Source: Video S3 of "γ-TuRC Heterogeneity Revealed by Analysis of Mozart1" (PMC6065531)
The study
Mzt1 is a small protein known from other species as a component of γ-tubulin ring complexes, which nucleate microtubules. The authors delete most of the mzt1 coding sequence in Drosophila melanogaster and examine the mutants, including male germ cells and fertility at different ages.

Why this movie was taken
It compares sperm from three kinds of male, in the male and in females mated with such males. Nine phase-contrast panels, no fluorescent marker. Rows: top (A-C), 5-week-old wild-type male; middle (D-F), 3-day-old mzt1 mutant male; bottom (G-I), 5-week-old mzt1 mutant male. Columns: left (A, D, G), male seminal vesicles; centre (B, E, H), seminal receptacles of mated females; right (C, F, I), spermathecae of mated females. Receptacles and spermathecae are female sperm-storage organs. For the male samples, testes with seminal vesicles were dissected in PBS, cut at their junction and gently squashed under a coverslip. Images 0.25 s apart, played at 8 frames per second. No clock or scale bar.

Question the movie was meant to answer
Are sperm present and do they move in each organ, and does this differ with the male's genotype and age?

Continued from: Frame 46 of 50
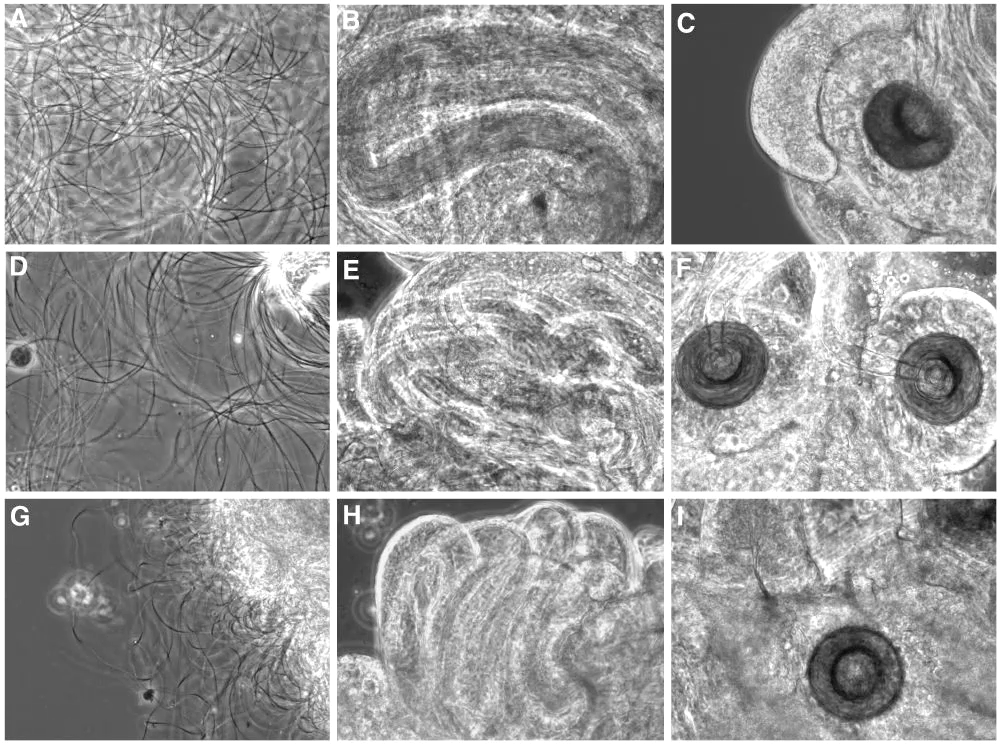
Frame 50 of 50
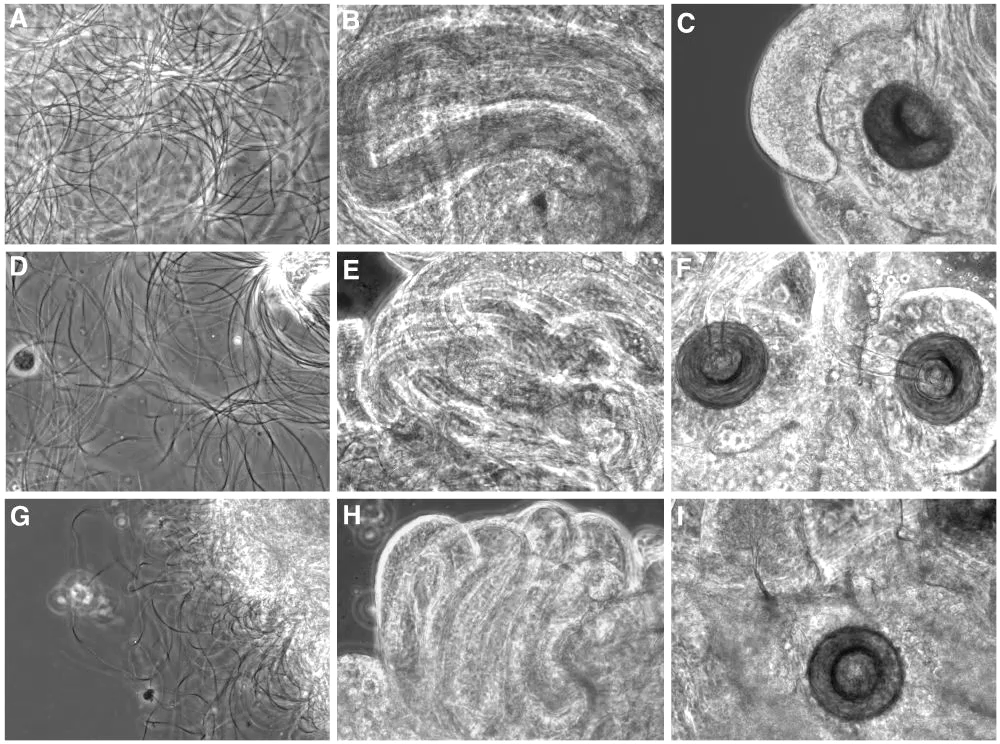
The old wild-type and young mutant sperm are still beating at the end of about 12 seconds. In A, the curved bundle keeps its lower focus, but its upper end fans into loose crossings, so one stretch of tails separates while another stays entangled. In D, the broad arc thins and its tails regroup into steeper curves, while the crossing nearest the tissue persists. The round body edges toward the tissue past a stationary bright particle. Stored sperm keep moving in B, in E and in both of F's capsules.

Almost all the old mutant's sperm in G never changed their curves; one short segment flicked now and then. H's folds stay near rest until a new small shift begins in the last quarter second, without internal streaming. Age alone did not stop wild-type sperm, and the mutation alone did not stop young sperm, even after transfer, so the two together probably do. Sperm may be made defective as the germline ages, or fail during long storage; this movie cannot separate these. H and I show no motile sperm, but cannot prove that none were transferred. C's faint shimmer only suggests moving wild-type sperm.

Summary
Drosophila males keep finished sperm in the seminal vesicle, and mated females store them in the receptacle and spermathecae. The long tails bend when axonemal dynein slides their microtubules. Over 12.25 s, old wild-type sperm (A) repeatedly gathered and separated: one focus dispersed by 6.25 s, and a thick bundle formed by 11.25 s. Young mutant sperm (D) swept into wide loops from about 5 s, around a crossing that lasted to the end. Nearly all old mutant sperm (G) kept the same curves throughout, but one short tail segment curled back slowly and flicked out at about 2.75, 6.5 and 9.75 s. Packed sperm moved all through the movie in the receptacles of the wild-type's mate (B) and the young mutant's mate (E), and in both spermathecal capsules of F. In H, two outer folds of the receptacle sank from 5.75 s and recovered by 7.5 s; a second squeeze began at about 8.25 s, deepened the cleft between them until 9.5 s and relaxed by 11.25 s.

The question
The movie answers most of it. In the seminal vesicles, sperm are present in all three males; those in A and D move, and those in G are almost all still (compare frames 1, 26 and 50). In the receptacles, B and E hold moving sperm: E's lumen changes about ten times more from frame to frame than tissue beside it. H shows organ movement but no recognisable motile sperm. In the spermathecae, both capsules in F hold moving sperm, C shows a weaker local shimmer that is probably sperm, and I shows none. The young mutant's sperm are therefore transferred, stored and motile, and the loss of motility depends on age and genotype together, from one sample each. Absence of motion in H and I does not prove that no sperm were transferred.

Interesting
1. One tail segment in G curls slowly and flicks out every 3.25 to 3.75 s while its neighbours stay fixed. Some old mutant sperm may therefore keep a little motor activity. I am confident that it moves, but less so of the rhythm, because only three flicks were seen and four images per second can alias faster beating. High-speed imaging of many isolated tails, with dynein-mutant sperm as a control, would test it.

2. H's receptacle contracts and relaxes without visible motile sperm. Its muscle may therefore work independently of them. I am fairly confident that the shape change is reversible, less so of its cause. Compare virgin and mated females, with labelled muscle and sperm and with contraction blocked.

3. G's tails look shorter and more sharply curved than those in A or D, and nearly all keep their curves. They could be locked in rigor, dead or structurally damaged. Confidence is low, since tissue and focus hide much of each tail. Measure isolated sperm, test viability and ATP reactivation, and examine axonemes by electron microscopy. Comparing newly made sperm from old males with long-stored sperm would separate germline ageing from storage damage.

